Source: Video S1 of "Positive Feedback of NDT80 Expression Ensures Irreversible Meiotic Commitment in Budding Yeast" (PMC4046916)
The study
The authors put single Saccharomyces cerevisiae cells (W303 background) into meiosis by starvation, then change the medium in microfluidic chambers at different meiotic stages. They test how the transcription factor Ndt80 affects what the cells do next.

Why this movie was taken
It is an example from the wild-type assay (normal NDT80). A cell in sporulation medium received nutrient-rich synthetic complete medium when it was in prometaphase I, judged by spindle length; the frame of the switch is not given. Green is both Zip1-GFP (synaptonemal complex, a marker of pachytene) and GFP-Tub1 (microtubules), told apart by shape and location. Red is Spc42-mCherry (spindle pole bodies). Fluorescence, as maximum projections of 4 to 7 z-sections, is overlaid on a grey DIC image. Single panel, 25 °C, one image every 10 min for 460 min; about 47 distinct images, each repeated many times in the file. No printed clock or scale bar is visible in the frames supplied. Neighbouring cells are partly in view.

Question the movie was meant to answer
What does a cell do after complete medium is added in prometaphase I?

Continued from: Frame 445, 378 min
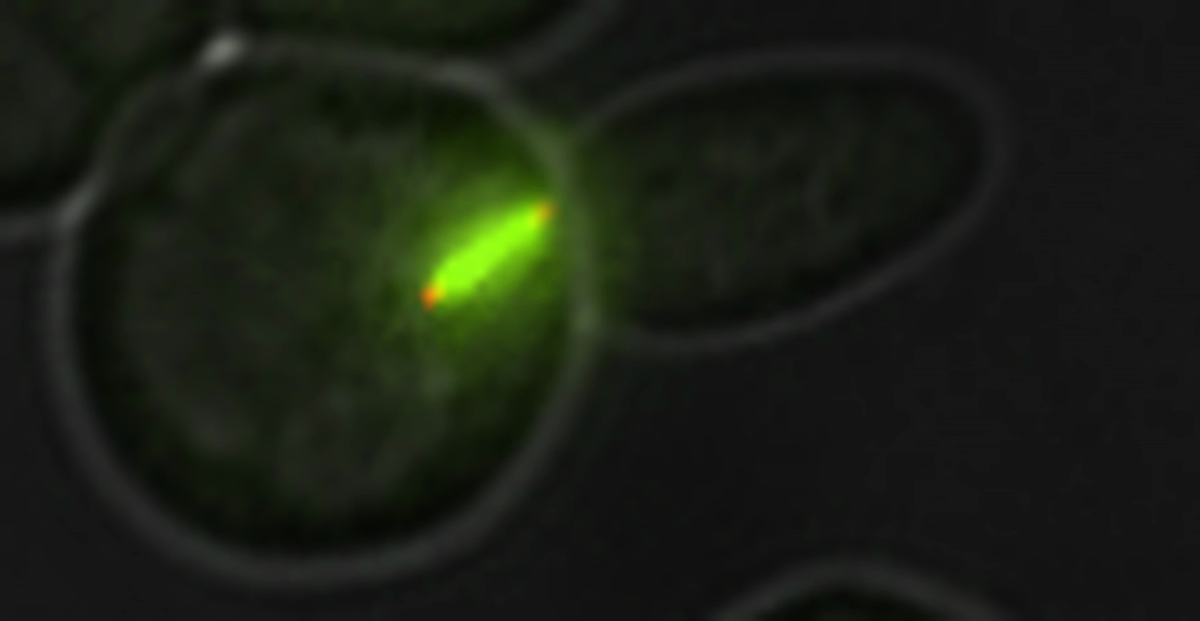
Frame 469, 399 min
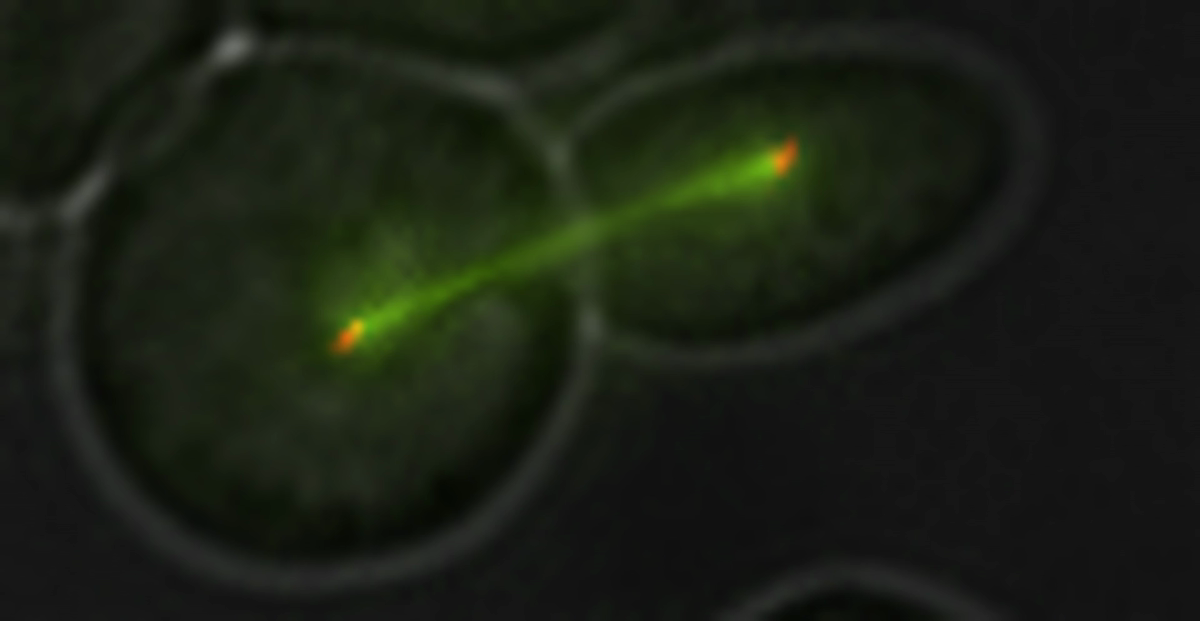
The cell has entered anaphase and is dividing its nucleus between mother and bud, as in a mitotic division, which strengthens the case for return to growth. At 388 min the spindle aligns with the mother–bud axis and one Spc42 pole reaches the neck, but its length is unchanged, so the slight lengthening at 378 min was probably not yet anaphase. By 399 min the poles are more than three times farther apart, over nine-tenths of a mother diameter, and the spindle crosses the neck, confirming that the bud belongs to this cell.

One pole moves deep into the bud while the other backs into the mother. Midzone motors sliding microtubules apart, perhaps with dynein pulling at the cortex, could do this. GFP-Tub1 now forms a thin, dim bridge with brighter ends, as expected for few interpolar microtubules. APC/C-Cdc20 has probably released separase to cut cohesin, but without labelled chromosomes the movie can't show whether sisters or homologues separated.

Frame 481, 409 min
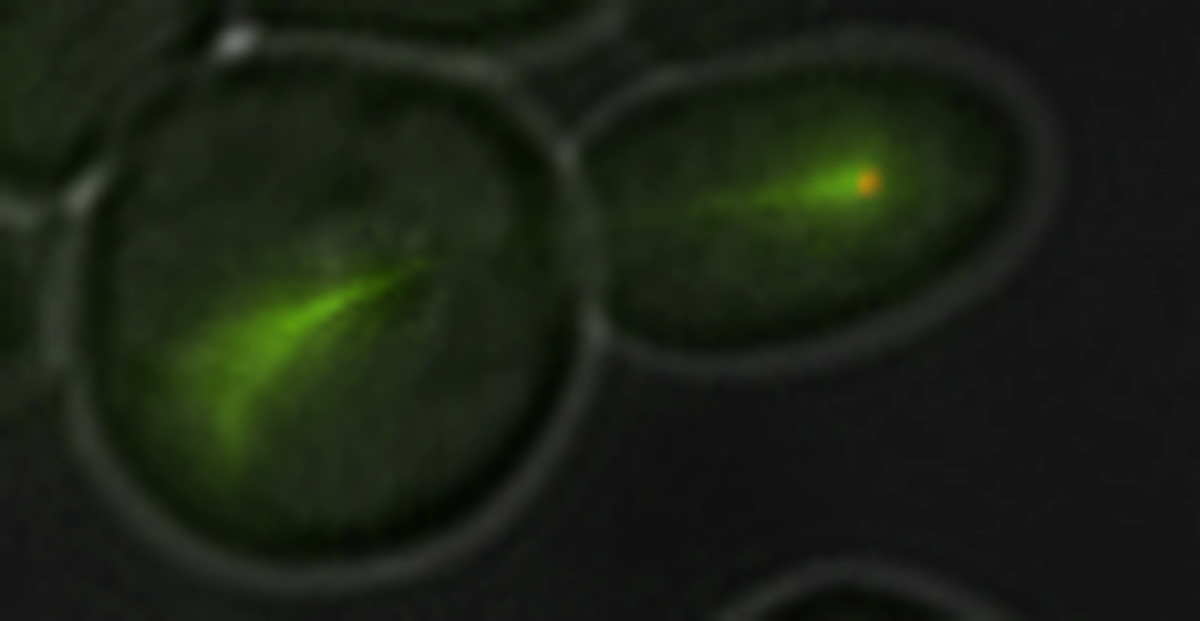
The cell has finished anaphase and is taking its spindle apart, which points to mitotic exit. The GFP-Tub1 bridge that crossed the neck at 399 min has a gap there now, leaving two half-spindles that taper toward each other, one in the mother and one in the bud. The poles had probably moved farther apart first: the bud's Spc42 focus is deeper in the bud, and the mother's array reaches back toward the far cortex. Its Spc42 is missing and the array is blurred, so that pole probably lies outside the imaged depth. A midzone too faint or deep to detect is possible, but the tapered ends favour breakage.

In mitotic yeast, falling CDK activity, Cdc14 and APC/C-Cdh1 help dismantle the midzone and allow cytokinesis. The bent part of the mother's array may be cytoplasmic microtubules. Each compartment has probably received a nucleus, but the movie shows neither DNA nor cytokinesis.

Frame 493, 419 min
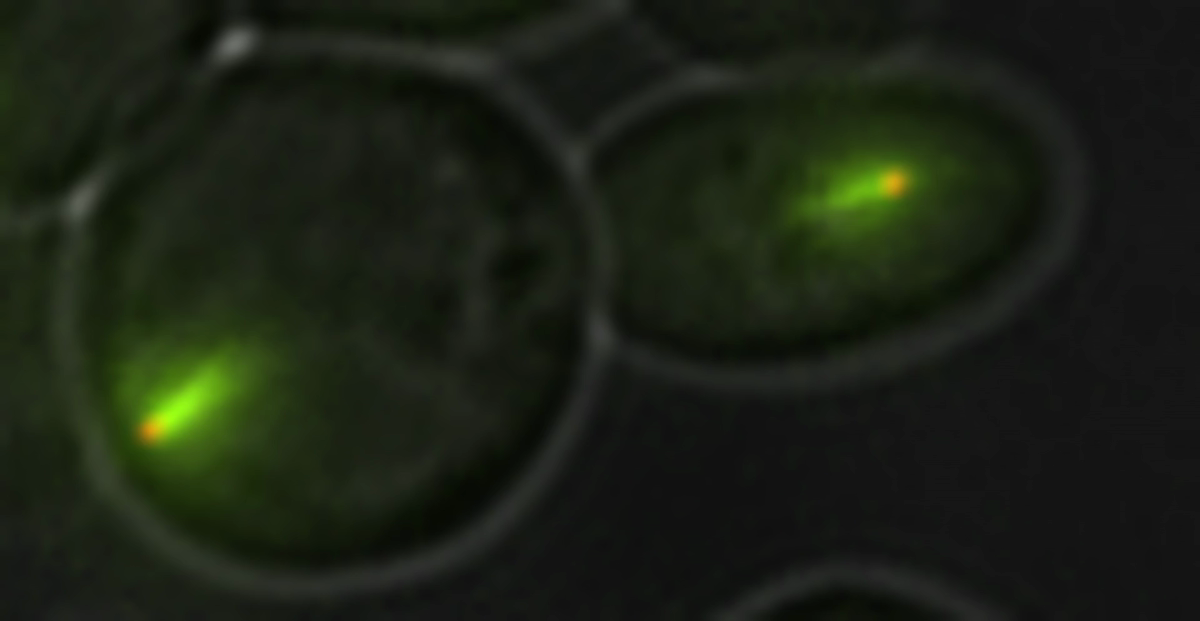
The cell has completed spindle disassembly, leaving one pole with a short microtubule remnant in the mother and one in the bud. This strongly supports breakage at 409 min over a hidden midzone: nothing bridges the neck, and the tapered half-spindles have shrunk to compact rods that still point back toward it. They probably depolymerise from their inward plus ends, helped by falling CDK activity and, in mitotic yeast, kinesin-8 Kip3.

Spc42 now caps the mother's rod next to the cortex farthest from the neck, confirming that this pole was only out of view before. The poles lie about one and a half mother diameters apart, so each compartment very probably holds a nucleus. The haze around each rod may be free nuclear tubulin, though blur could add to it.

Each compartment shows a single Spc42 focus and no new bipolar spindle, so there is no sign of meiosis II. Cytokinesis can't be judged from the neck outline.

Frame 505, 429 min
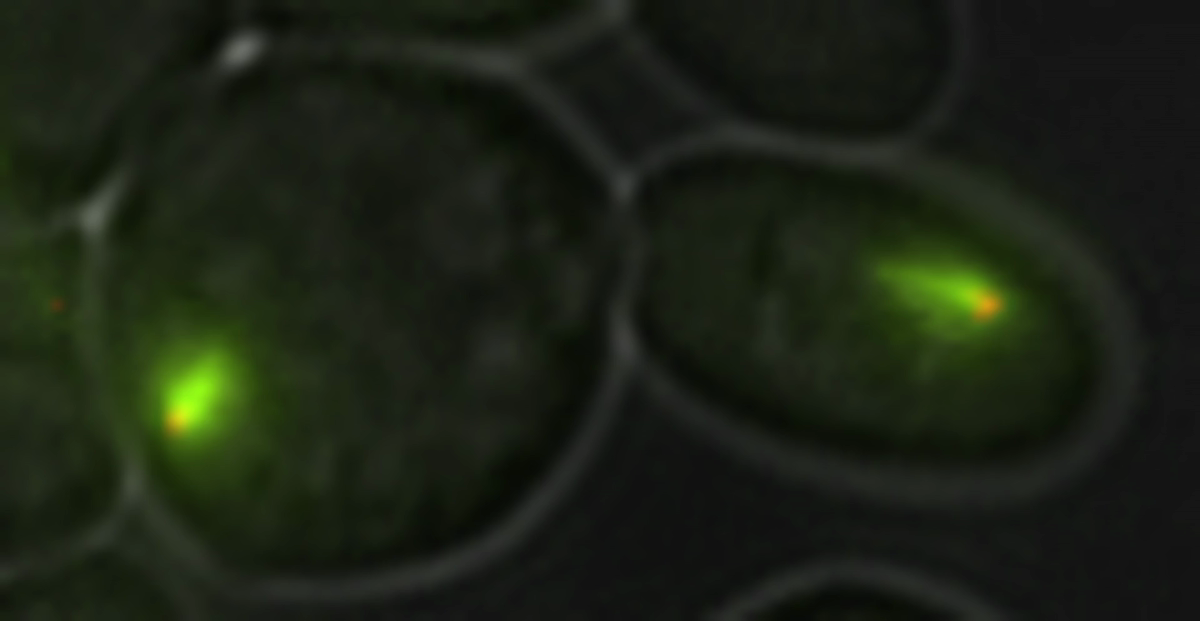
The two cell bodies hold separate, single-pole microtubule arrays and show no new spindle, as expected after mitotic exit and early in G1. In the mother, the GFP-Tub1 rod loses its faint tapering tail and shortens modestly, its bright part by a tenth to a fifth, to an oval, through further depolymerisation or a steeper tilt. In the bud, the array is no shorter but opens from Spc42 into a fan with a fainter side branch. It may be changing from a half-spindle remnant into an interphase-like array, including cytoplasmic microtubules that position the nucleus. The bud's pole also sits somewhat closer to the tip.

The bud swings about 20° around its junction with the mother while a neighbour comes to press against its side, so crowding is the likely cause. A pivoting joint and the line across it would suit a septum, but neither proves cytokinesis.

With no meiosis II spindles or spores visible, return to growth remains the best reading.

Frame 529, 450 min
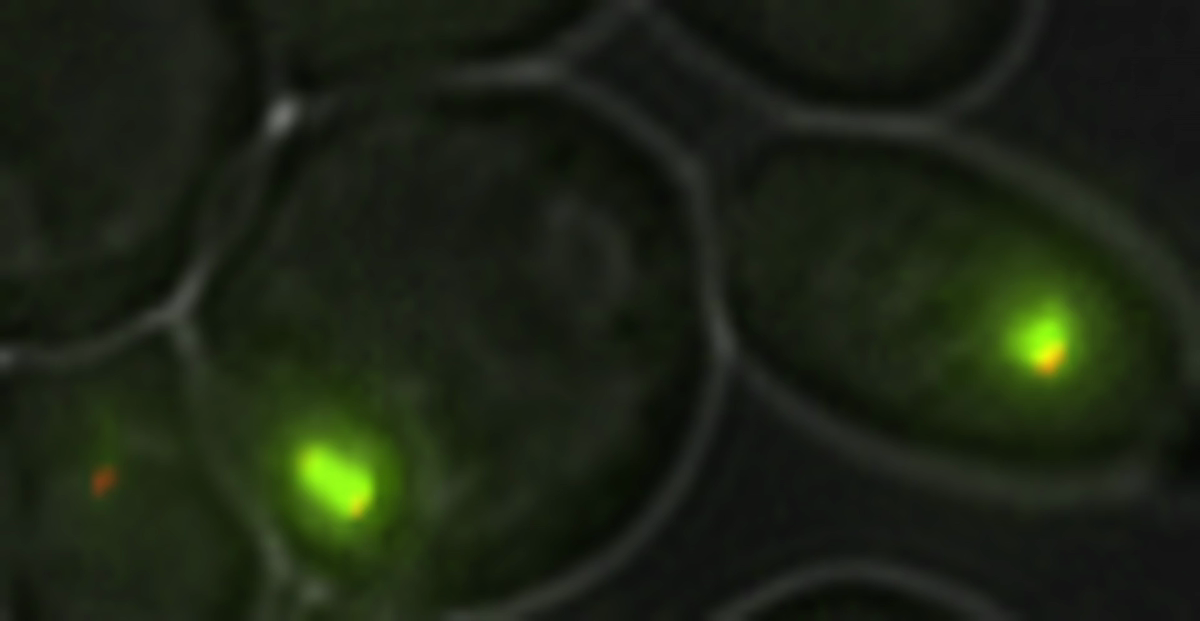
The mother is probably building a new short bipolar spindle. Its GFP-Tub1 shrinks to an oval at 440 min, then becomes a thicker, brighter bar by 450 min. Spc42 is clear at one end, and a weaker excess sits at the other, unlike the single-pole array at 440 min, where the far end shows none. Two poles about an eighth of the mother's diameter apart would explain this, although the weak one could still be signal overlap. The next mitotic cycle is the likelier reading after the budded division, but meiosis II isn't excluded, and no new bud is visible.

In the bud, the fan contracts to a compact array at one Spc42 focus. The opening seen at 429 min was therefore transient, perhaps a last remnant of the half-spindle or a change in tilt, rather than a lasting interphase array.

The mother's outline now runs more continuously across the former neck as crowding shifts both bodies, suggesting a septum, though cytokinesis remains unproven. No spores are visible.

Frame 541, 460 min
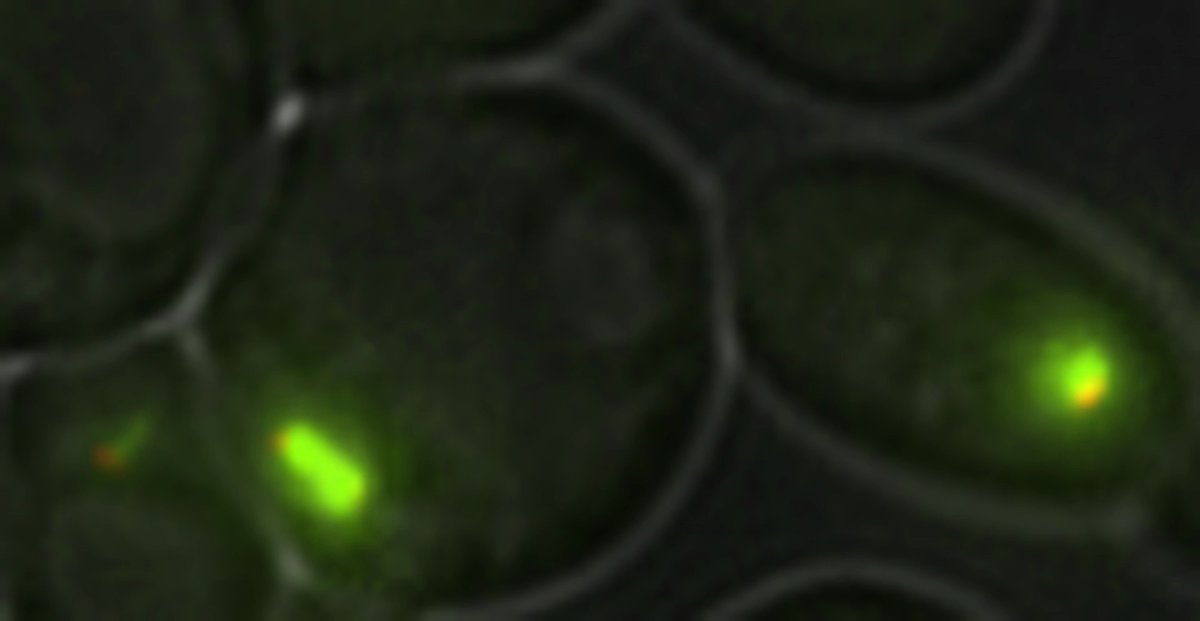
The mother has probably rebuilt a short bipolar spindle, while the bud still holds a single-pole array. In the mother, the GFP-Tub1 bar lengthens to about a fifth of the cell's diameter, close to its metaphase I length. Spc42 is now clear at the end facing the outer cortex and weak at the other, the reverse of 450 min. Signal at both ends in two successive images fits two poles trading focus better than one pole swinging around, and their spacing has grown by roughly a third.

In the bud, the compact array keeps one Spc42 focus near the tip. In mitotic yeast, mothers commonly start the next cycle before their smaller daughters, which could explain the difference. In a companion movie, a cell returned to growth from metaphase I behaved similarly: its mother formed its next spindle with a second bud and divided again. No second bud is visible here, so a hidden bud or a return to the meiotic program remains possible.

By the end, this cell has answered the medium by budding and dividing its spindle between mother and bud, with no spores visible. For this cell, prometaphase I lay before irreversible commitment, if it was staged correctly, but one cell can't show how typical that is.

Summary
This starved diploid links meiotic progress to nutrients: Ndt80 drives pachytene exit, while nutrients can restore growth until commitment. From 0 to about 123 min the cell stayed in prophase I, with hazy Zip1-GFP and microtubules fanning from one Spc42 site, its poles probably duplicated but unseparated. The Zip1 haze had faded by 133 min, and by 143 min the poles had separated into a short bipolar spindle. In that same step the cell abruptly lost 3–4% of its diameter, probably an osmotic response to the arriving complete medium. The spindle swivelled for about four hours without sustained elongation, as in prometaphase or metaphase I with homologues presumably still linked. A bud was faintly visible at 327 min and clear by 337 min. The intact spindle then aimed at the bud, reached the neck at 388 min and had elongated through it by 399 min. It broke at 409 min and was disassembled by 419 min, leaving one pole in each compartment and indicating mitotic exit. By 460 min the mother had probably assembled another short spindle, while the bud kept a single-pole array.

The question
After complete medium, this wild-type cell returned to growth: it budded and divided its spindle between mother and bud, as in mitosis, instead of forming spores. The movie answers clearly for this cell's behaviour: 215 and 317 min show the unbudded cell with a bipolar spindle, 327–337 min the bud, 399 min the spindle across the neck, and 409–419 min its breakdown. The switch isn't marked, but the shrinkage at 133–143 min probably dates it to the start of prometaphase I, because companion movies of this study show one similar drop near the stage named for medium addition. Prometaphase I therefore came before irreversible commitment here. It isn't uncommitted in every cell: a companion cell given medium in prometaphase I finished meiosis and formed spores, so the boundary may lie within or close to this stage. One cell gives no frequency, the companion's genotype isn't stated in its legend, and this movie has no reduced-Ndt80 comparison. Neither DNA segregation nor cytokinesis is shown directly.

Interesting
1. The spindle built by 143 min apparently served the budded division, with no disassembly seen at 10-min sampling. It waited about 250 min before anaphase, roughly twice as long as in the companion cell that finished meiosis. Recombined homologues may therefore have entered a mitosis-like anaphase after a nutrient-induced delay; whether they or sisters separated is unknown. Spindle persistence is fairly certain, the cause of the delay is not. Fluorescent tags on one or both homologues, with Rec8 and Pds1 reporters, would show what separated and when.

2. By 317 min the spindle had crossed to the side where the bud appeared 10 min later. Microtubule capture at a new polarity site could have pulled the nucleus before budding was visible. In a companion cell returning to growth from metaphase I, the spindle also moved to the future bud side just before budding. This is tentative, since the spindle wandered earlier and the cell could have rolled. Faster imaging of a Cdc42-GTP or septin reporter, with and without Kar9 or dynein, would test it.

3. The mother probably built a spindle at 450–460 min without a visible bud. It may be uncoupling spindle assembly from budding, or resuming meiosis; a hidden bud is also possible. Confidence in two poles is moderate, and in the cause low. Longer three-dimensional imaging with Whi5 and Ndt80-target reporters could distinguish these.

